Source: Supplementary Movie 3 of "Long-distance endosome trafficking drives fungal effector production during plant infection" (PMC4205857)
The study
The authors work on the corn smut fungus Ustilago maydis, which infects maize. They study early endosomes in its cells, and whether their behaviour matters for infection.

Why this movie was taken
It tests a synthetic protein, EAP, made of a mutant kinesin-1 motor head (a rigour form) fused to the endosome-binding Phox domain of Yup1. EAP is under the crg1 promoter, which is off in glucose and on in arabinose. Live cells in culture carry GFP-Rab5a, a marker of early endosomes; the greyscale appears inverted, so GFP signal is dark. Left panel, OFF (no EAP): by the paper's methods, glucose medium. Right panel, ON (+EAP): arabinose medium, probably about 5 h of induction. The cells look yeast-like, but the caption does not state the cell form. The clock at lower left appears to be in seconds, 0 to 6.6 s, about 0.15 s per frame. Scale bar 5 µm.

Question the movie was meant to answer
How do early endosomes behave over a few seconds in cells without and with EAP, and is there any difference?

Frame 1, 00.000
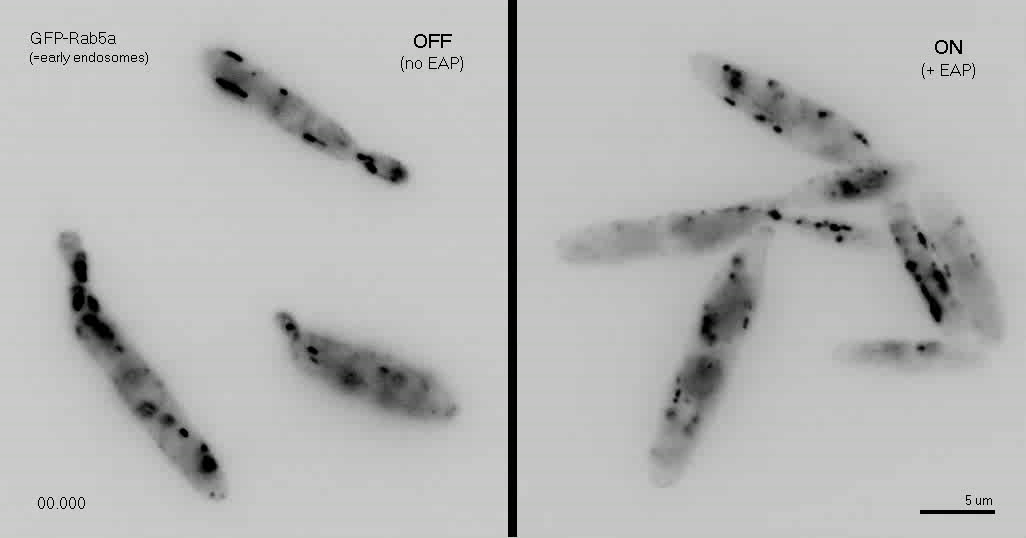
These are elongated, yeast-like cells of *Ustilago maydis*, and several in the OFF panel carry a small, narrow-necked outgrowth that is probably a growing bud. GFP-Rab5a marks the cytoplasmic face of early endosomes, which sort cargo taken up by endocytosis. Earlier work in this fungus showed that kinesin-3 carries these endosomes toward microtubule plus ends and dynein carries them back, so they shuttle over many micrometres at around 2 µm per second. EAP should block this travel: its Phox domain binds endosomal membrane, probably through the lipid PI3P, while its rigour kinesin-1 head grips the microtubule without stepping or letting go. The endosomes would then be tethered to their own tracks, with the motors themselves left intact.

At time zero both populations contain distinct Rab5a-positive endosomes, so induced cells have not lost the compartment. In the OFF cells endosomes gather around the bud neck, inside the bud and near the poles, with others between; some look elongated, which could be clustering or movement during the exposure. The ON cells hold mostly small puncta, often in rows along the cell, as expected if they sit on microtubules, plus some denser groups. A single frame cannot show whether any endosome is moving, and the carbon source also differs between panels.

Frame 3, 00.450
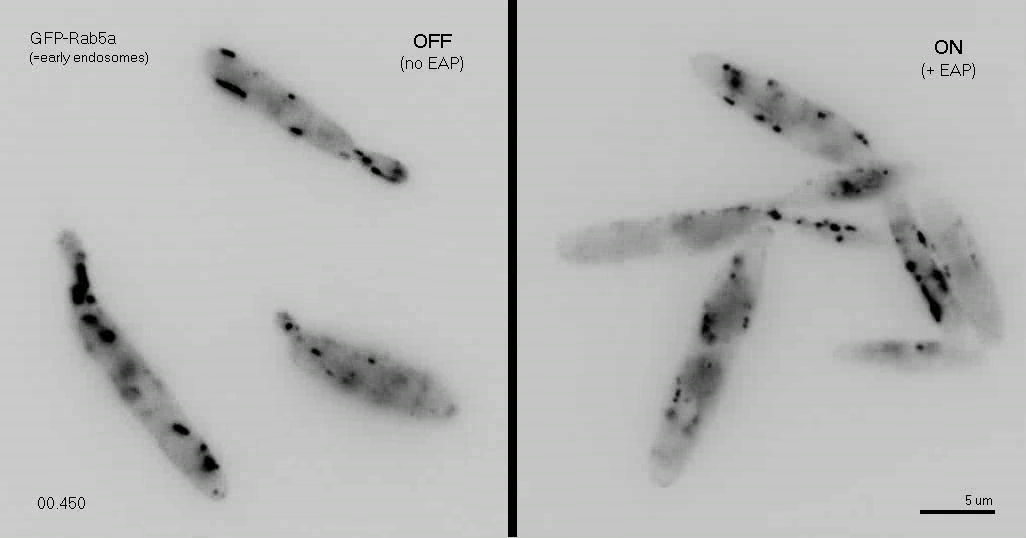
Without EAP, motors are already moving endosomes both ways along the cell. In the upper budded OFF cell, an elongated Rab5a-positive body separates. Its larger part travels about 1 µm away from the bud in 0.45 s, roughly 2 µm per second, while a small endosome runs about 1.7 µm toward the bud neck. A third shifts about 0.6 µm toward the bud. Such fast displacement along the cell axis fits kinesin-3 and dynein transport better than diffusion, although microtubule polarity is not visible, so no run can be assigned to a motor. In the bent cell, two endosomes nearer the far pole converge into one elongated shape, and the crowded endosomes below the bud neck resolve into separate bodies. Some OFF endosomes, including those at the poles, barely move, perhaps waiting between runs.

With EAP, nearly every traceable endosome holds its place, including the rows of puncta. This is what rigour heads locked onto microtubules would produce, but half a second cannot exclude pausing, and stillness alone does not separate tethering from lost motor activity.

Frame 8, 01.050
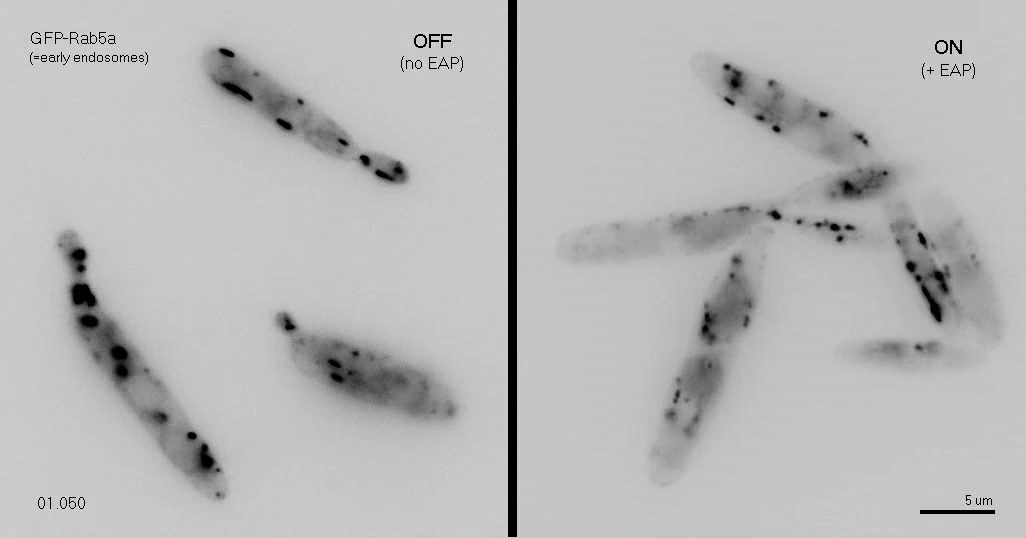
Without EAP, endosomes run both ways along the same stretch of cell. In the bent OFF cell, one endosome moves away from the bud while another moves toward it. Each covers about 1.5 µm in 0.6 s, and they end side by side. Opposed runs at this speed rule out bulk cytoplasmic flow and fit kinesin-3 and dynein working at once, on the same or neighbouring microtubules. Nearer the far pole, the elongated shape that formed when two endosomes converged separates again. One runs toward the bud and the other stops after a shorter move poleward, so the two were probably only overlapping. At the bent cell's neck, part of the crowded group shifts into the bud. In the upper cell, the small runner from the mother joins the neck while another endosome leaves it and moves about 1.2 µm into the mother, so the neck carries traffic both ways.

With EAP, the rows and groups keep their arrangement. After a full second, ordinary pausing is a weaker explanation for so many still endosomes, and tethering a stronger one.

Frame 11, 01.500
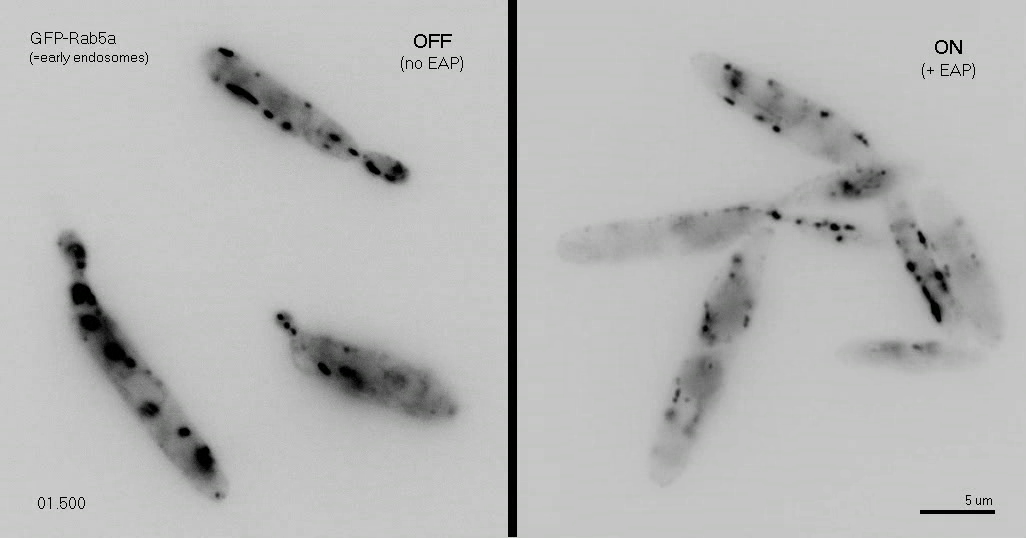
Without EAP, opposing motor runs carry endosomes past one another. In the lone OFF cell with the small thin bud, two neighbouring endosomes slide past each other, one toward the bud and one away, each covering about 1 µm in 0.45 s. They do so without stalling, so they are probably on separate microtubules or on different sides of one. In the bent cell, the pair that met earlier overlaps completely, then a smaller body re-emerges on the side away from the bud, so the two did not fuse stably. How they parted is unclear: the larger body lies on the bud side both before and after, so brief contact with reversal, or fission after contact, is as possible as passing.

Two other endosomes in the bent cell move steadily toward the bud at roughly 1 to 2 µm per second. In the upper cell, one endosome leaves another and runs away from the bud. The endosomes at the neck spread out, one moving about 0.6 µm into the mother and another slightly toward the bud, which is exchange between the two compartments.

With EAP, the rows and groups keep their places, as tethering predicts.

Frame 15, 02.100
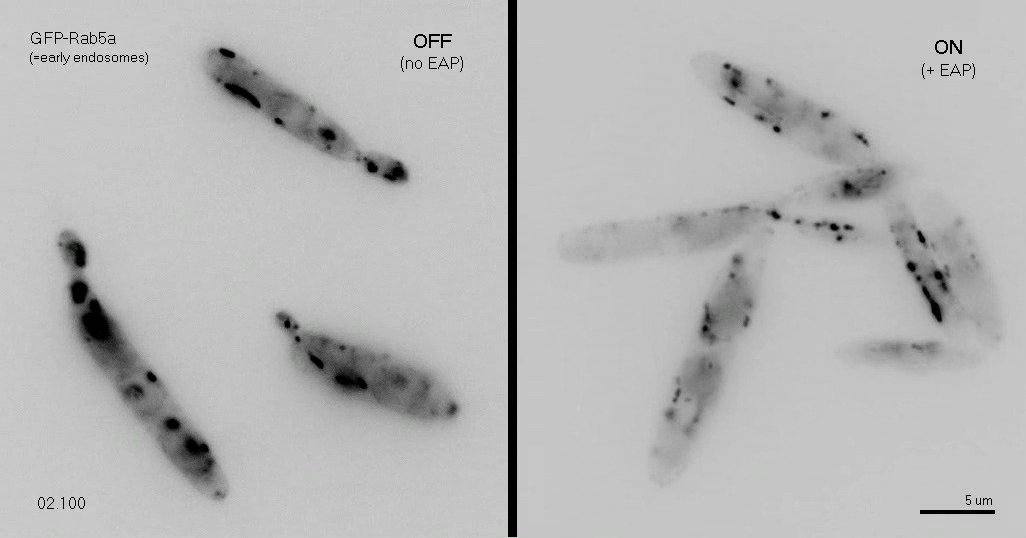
Without EAP, the endosome that re-emerged from its partner in the bent OFF cell keeps its heading. It runs about 1.7 µm further from the bud in 0.6 s, near 3 µm per second, while the larger endosome it left goes toward the bud. That persistence shows both are on motor-driven runs again, but it does not tell whether they passed each other or touched and turned back. The runner then draws level with a third endosome heading toward the bud along the opposite side of the cell, which fits traffic on separate microtubules. This third endosome fades as it moves, probably leaving focus. The large group at the far pole also starts to shift, moving about 1.2 µm toward the bud.

The larger endosome stops beside those below the neck, and they now overlap as one mass; clustering and fusion look alike here. In the upper cell, an endosome from the neck probably moves into the mother and overlaps another, again without showing fusion.

With EAP, the rows and groups still hold their places after 2.1 s, as expected if the rigour heads remain bound to microtubules.

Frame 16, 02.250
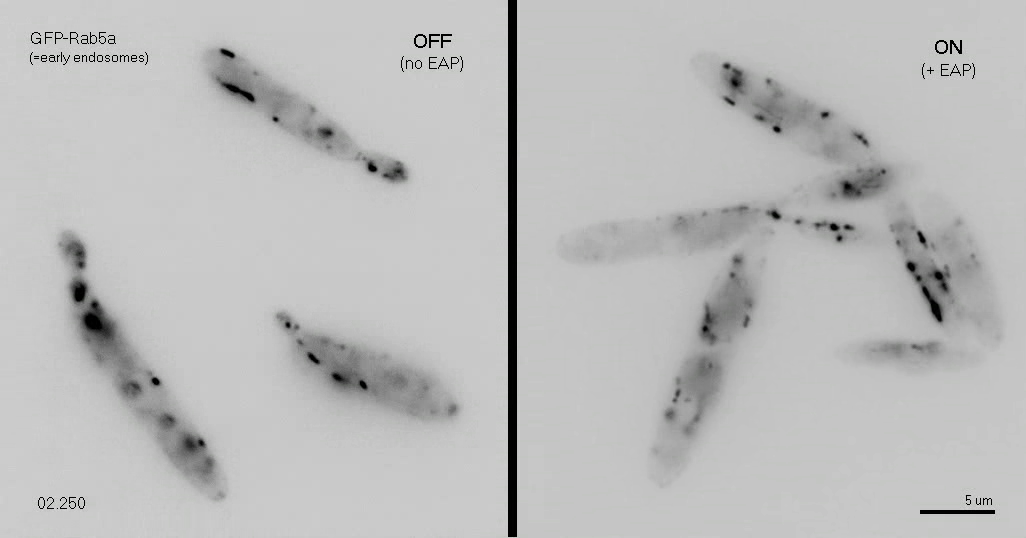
Without EAP, motors keep driving endosomes in both directions, and the runner in the bent OFF cell holds its course. It moves nearly 0.4 µm further from the bud in 0.15 s, about 2.5 µm per second, close to its earlier speed. An endosome nearer the far pole moves roughly 0.5 µm toward the bud while becoming faint and blurred, probably because it is leaving focus. Most OFF endosomes look smaller and weaker in this single step, but the cytoplasm weakens with them and the ON panel does not change, so this is a brightness step in the OFF recording, not loss of Rab5a.

In the lone OFF cell, two crowded endosomes separate: one shifts about half a micrometre toward the bud, while its neighbour moves slightly the other way. They were therefore probably close neighbours that were poorly resolved, although fission of one body cannot be excluded.

With EAP, the endosomes keep their spacing and positions. That continues to fit tethering, though this short interval adds little new evidence.

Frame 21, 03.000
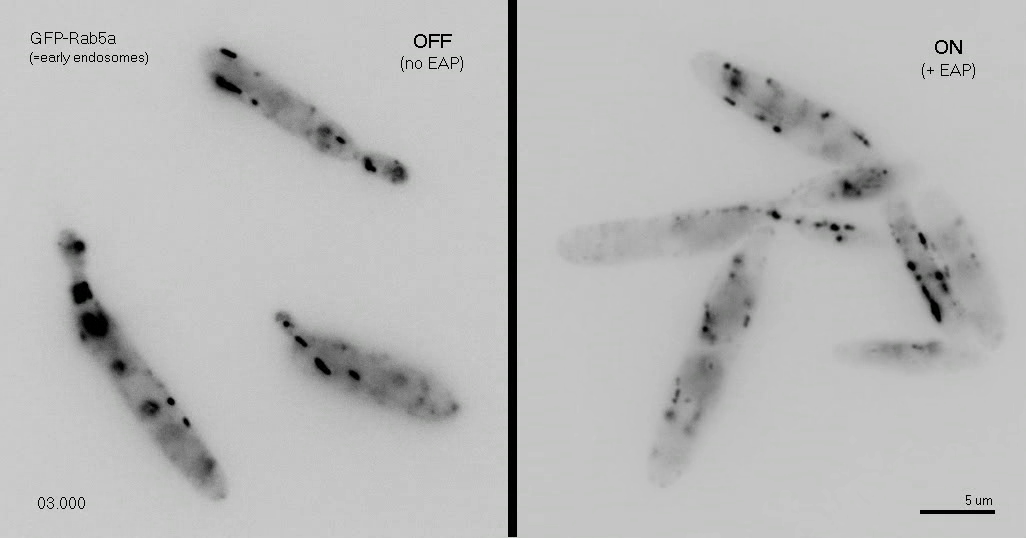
Without EAP, motors are bringing endosomes together on one side of the bent cell. The runner moves another 1.7 µm from the bud in 0.75 s, while an endosome starting near the far pole covers about the same distance toward it, closing their gap from about 5 to under 2 µm. Two blurred, ring-like endosomes also advance toward the bud and become clearer, supporting the earlier view that fading endosomes had only left focus. At the neck, one endosome arrives from the bud and another from the mother, enlarging the cluster there; fusion is not resolved.

In the lone OFF cell, three endosomes move toward the bud in file, roughly 0.9 to 1.4 µm each, while the cell and its polar endosome stay put. Kinesin-3 or dynein probably carries them along a shared microtubule or bundle.

With EAP, the rows and groups remain fixed through 3 s, strengthening the case for tethering over ordinary pausing.

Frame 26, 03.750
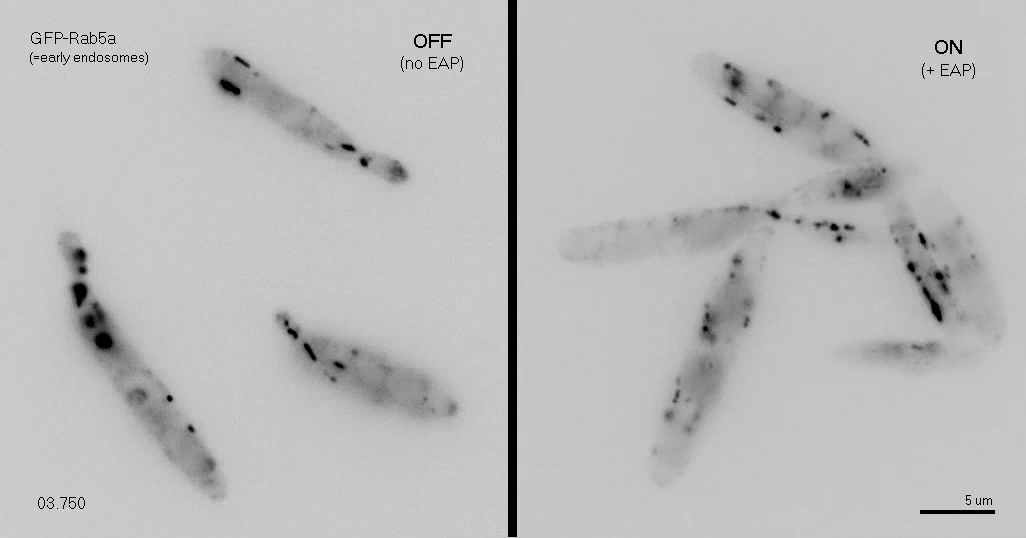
Without EAP, motor-driven traffic continues both ways. In the bent cell, the runner and the oncoming endosome meet, overlap within 0.3 s and separate by 0.45 s, ending about 2.5 µm apart. The body on the far-pole side is now slightly the larger, as the runner was before, so they probably passed, although two similar bodies could also touch and reverse. The one heading poleward keeps 2 to 3 µm per second, while the one heading toward the bud nearly pauses, so runs are interrupted independently. At the neck, one endosome leaves the cluster and enters the bud, while the mass just below it resolves into several bodies. That mass was therefore at least partly a cluster, not one fused compartment.

In the lone OFF cell, the file advances a further 0.8 to 1.3 µm toward the bud. A stretched member leaves behind a small body that drifts the opposite way, consistent with separation of overlapping endosomes or fission under opposing pull. In the upper cell, a previously slow polar endosome moves about 1.1 µm toward the bud, so at least this one was pausing, not anchored.

With EAP, no such restart appears, and the rows stay fixed.

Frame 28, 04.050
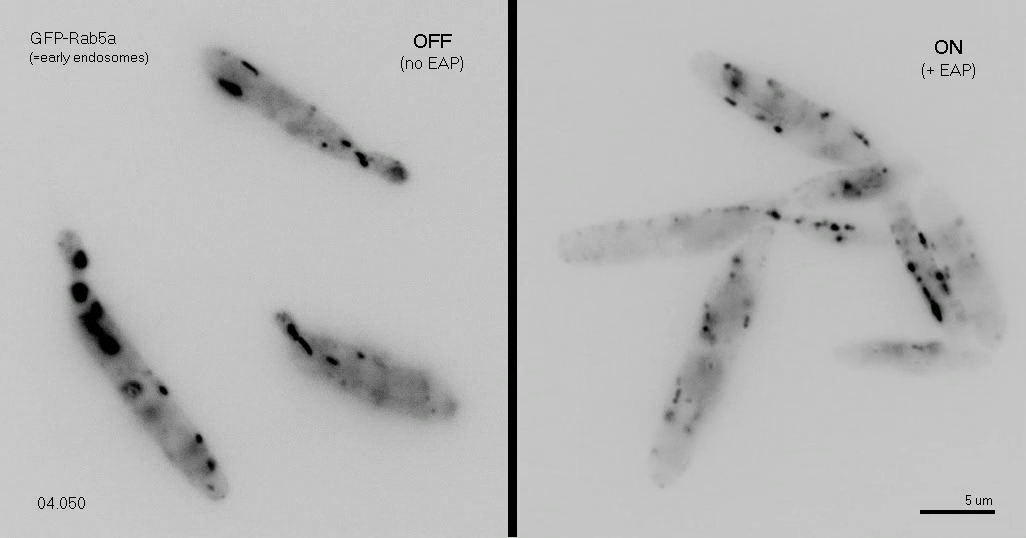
Without EAP, the endosomes that met in the bent cell keep going, each in its own direction. One moves about 0.7 µm toward the bud and the other about 0.8 µm toward the far pole, widening their gap from 2.5 to 4 µm in 0.3 s. The bud-bound endosome regains about 2 µm per second after its near-pause, so a motor can resume the same heading, perhaps without leaving the track. In the bud, the endosome that entered joins the one already there, and the two overlap as one body. Below the neck, the bodies look merged, but they have hardly moved and the OFF panel has brightened, so no new clustering need be inferred.

In the lone OFF cell, the leading endosome stops at the bud base while two followers each advance about 0.5 µm, the first closing up behind it. Such arrivals could build the clusters seen at necks, perhaps where tracks end or overlap. The upper cell's restarted polar endosome continues roughly 0.6 µm toward the bud.

With EAP, the rows show no comparable runs, as tethering predicts.

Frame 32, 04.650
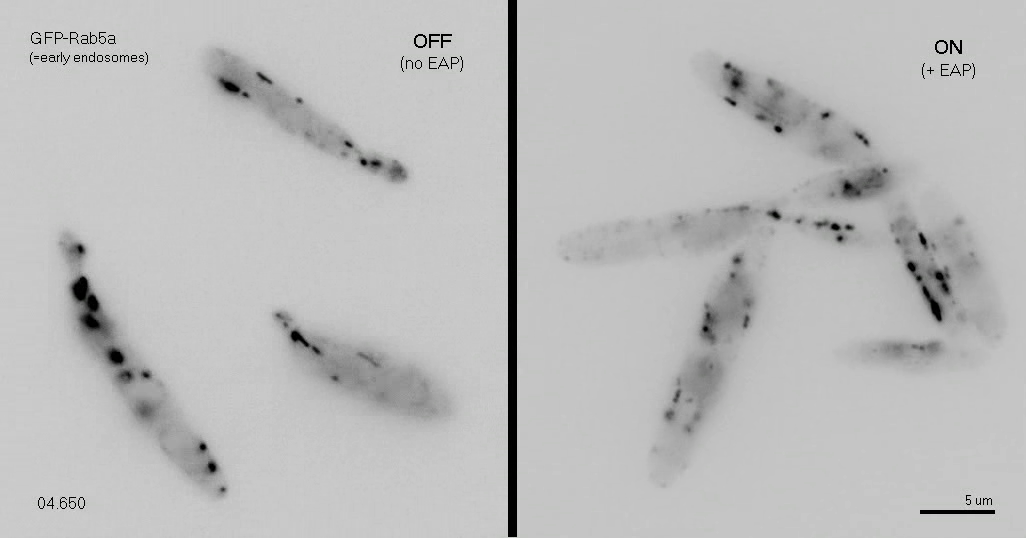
Without EAP, clusters at the bud neck lose members while taking in new ones. In the bent cell, the Rab5a body in the bud becomes two. One moves deeper into the bud, and the other runs about 1.2 µm back and joins the neck cluster. Two endosomes had come together there, so they probably separated again, although which one returned is unclear. Just below, the crowded mass opens up as one large endosome departs for the mother at about 1.5 µm per second, again suggesting a cluster of separate bodies. The endosome heading toward the bud continues another 1.5 µm at 2.5 µm per second, while its former partner stops near the far pole after about 0.5 µm.

In the lone cell, the last follower travels about 1.3 µm, nearly joining the endosomes at the bud base. In the upper cell, an endosome continues 1.2 µm from the pole toward the bud, while the neck body separates into two.

With EAP, even the dense groups shed no endosomes, as expected if each is tethered.

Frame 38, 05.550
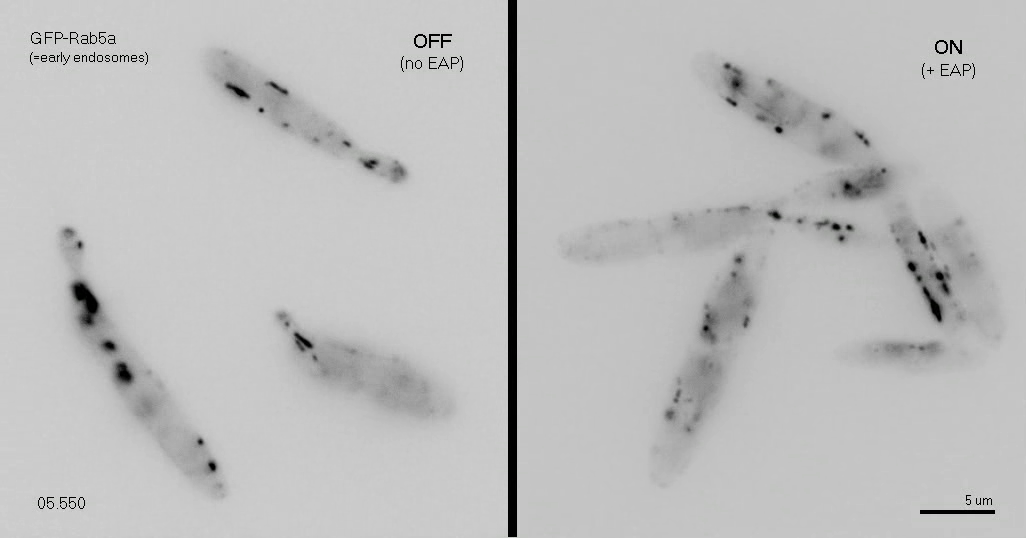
Without EAP, motor runs start and stop while neighbouring endosomes continue independently. In the bent cell, the large endosome that left the neck cluster moves about 0.9 µm further in 0.3 s, then nearly halts. Smaller endosomes overlap it, and one re-emerges on the bud side. This looks like another encounter or passage, although transient fusion cannot be ruled out. The oncoming small endosome then meets one leaving the neck mass, which keeps losing members. The two endosomes near the far pole hardly move, while a third beyond them fades, probably leaving focus.

In the lone cell, another endosome moves nearly 2 µm toward the bud base, where crowded bodies resolve into elongated, side-by-side shapes, possibly endosomes on parallel tracks. In the upper cell, a small endosome leaves a larger polar one and runs about 1.4 µm toward the bud before slowing.

With EAP, rows and dense groups retain their positions after 5.5 s. Ordinary pauses should probably have ended in some of them by now, so sustained tethering fits better, though lost motor activity remains possible.

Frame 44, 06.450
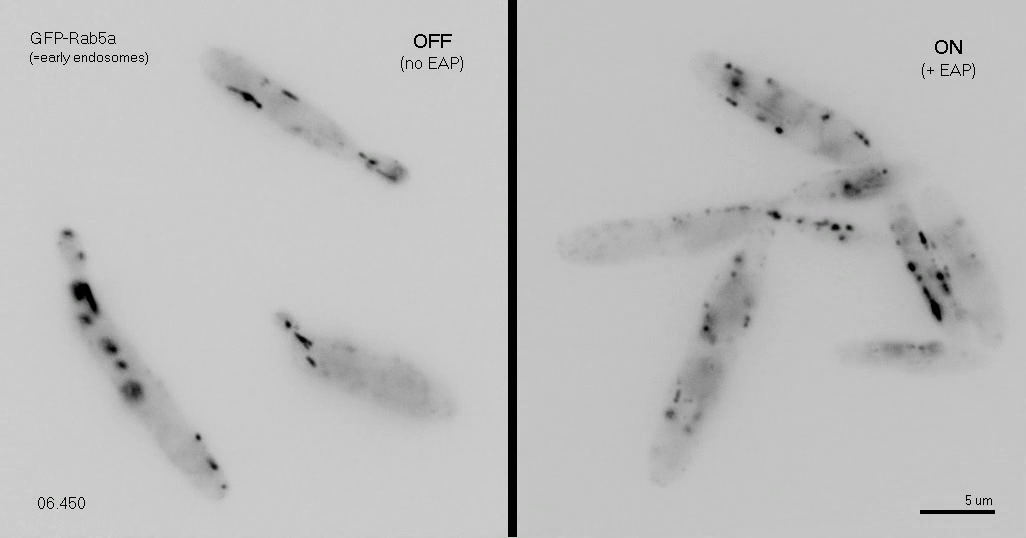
Without EAP, motors disperse endosomes that had gathered at the lone cell's bud base. One crowded body stretches, and a member appears to move about 0.9 µm into the thin bud, while a neighbouring elongated endosome shifts about 1 µm back into the mother. The bud base is therefore a place of exchange, not just a terminus.

In the bent cell, the large endosome that had nearly halted creeps another 1.2 µm from the bud, slowing as it goes. It spreads and turns ring-like while its peak fades, so it is probably sinking out of focus and the ring need not be a real lumen. A smaller body leaves it, overlaps the next endosome toward the bud, then a body of about the same size emerges on the near side. By then a faint one has also separated on the bud side. The first endosome may have reversed, but that next body formed when two endosomes met, so its poleward member may simply have continued past. An endosome also appears at the far pole, probably the one that had left focus. In the upper cell, one endosome advances about 1.2 µm to the neck, and another runs from the neck into the bud at about 2.4 µm per second.

With EAP, rows and groups remain fixed after nearly 6.5 s. The sustained arrest supports tethering, but the movie shows neither microtubules nor motors, so the attachment itself is inferred.

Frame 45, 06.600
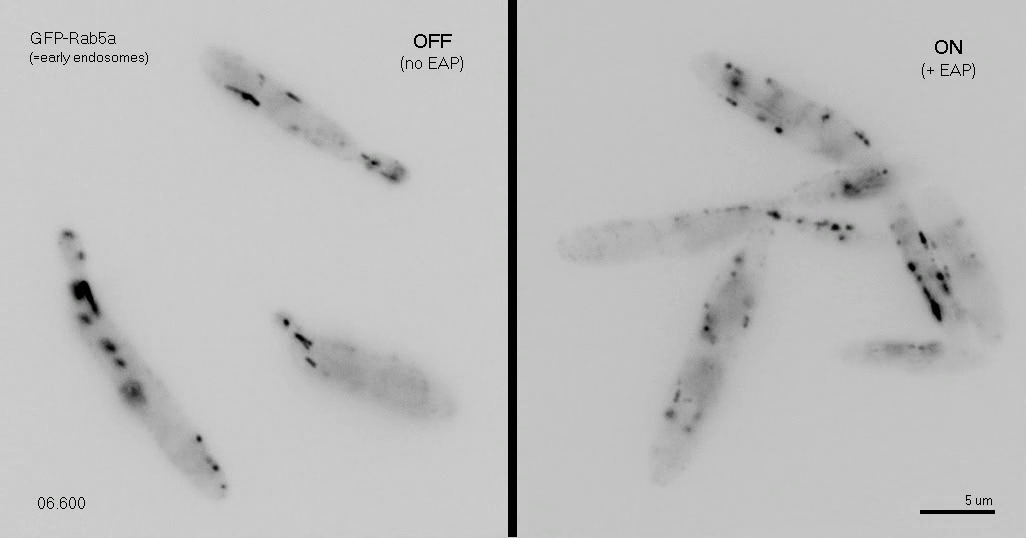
Without EAP, motors move a few endosomes only slightly in this last 0.15 s. In the upper cell, the elongated endosome near the pole creeps about 0.15 µm toward the bud, near 1 µm per second, and one at the neck edges about 0.2 µm toward the bud. One near the far pole of the bent cell shifts about 0.15 µm poleward as a fainter body separates behind it, while the large ring-like endosome stays put, so its slow creep has probably ended.

With EAP, even closely spaced puncta keep their positions and spacing, as they have throughout. Over 6.6 s, uninduced cells show two-way runs, pauses, restarts and exchange with the bud, whereas induced cells keep Rab5a-positive endosomes but show no comparable runs. EAP probably arrests them by anchoring them to microtubules. Lost motor activity would look similar here, but in another movie of this study, of an EAP-expressing hypha, kinesin-3-GFP still travels at about 1.6 µm per second past a still endosome cluster, which argues against a general motor failure. The carbon source also differs, so a control with arabinose but no EAP would be needed. Infection is not tested here.

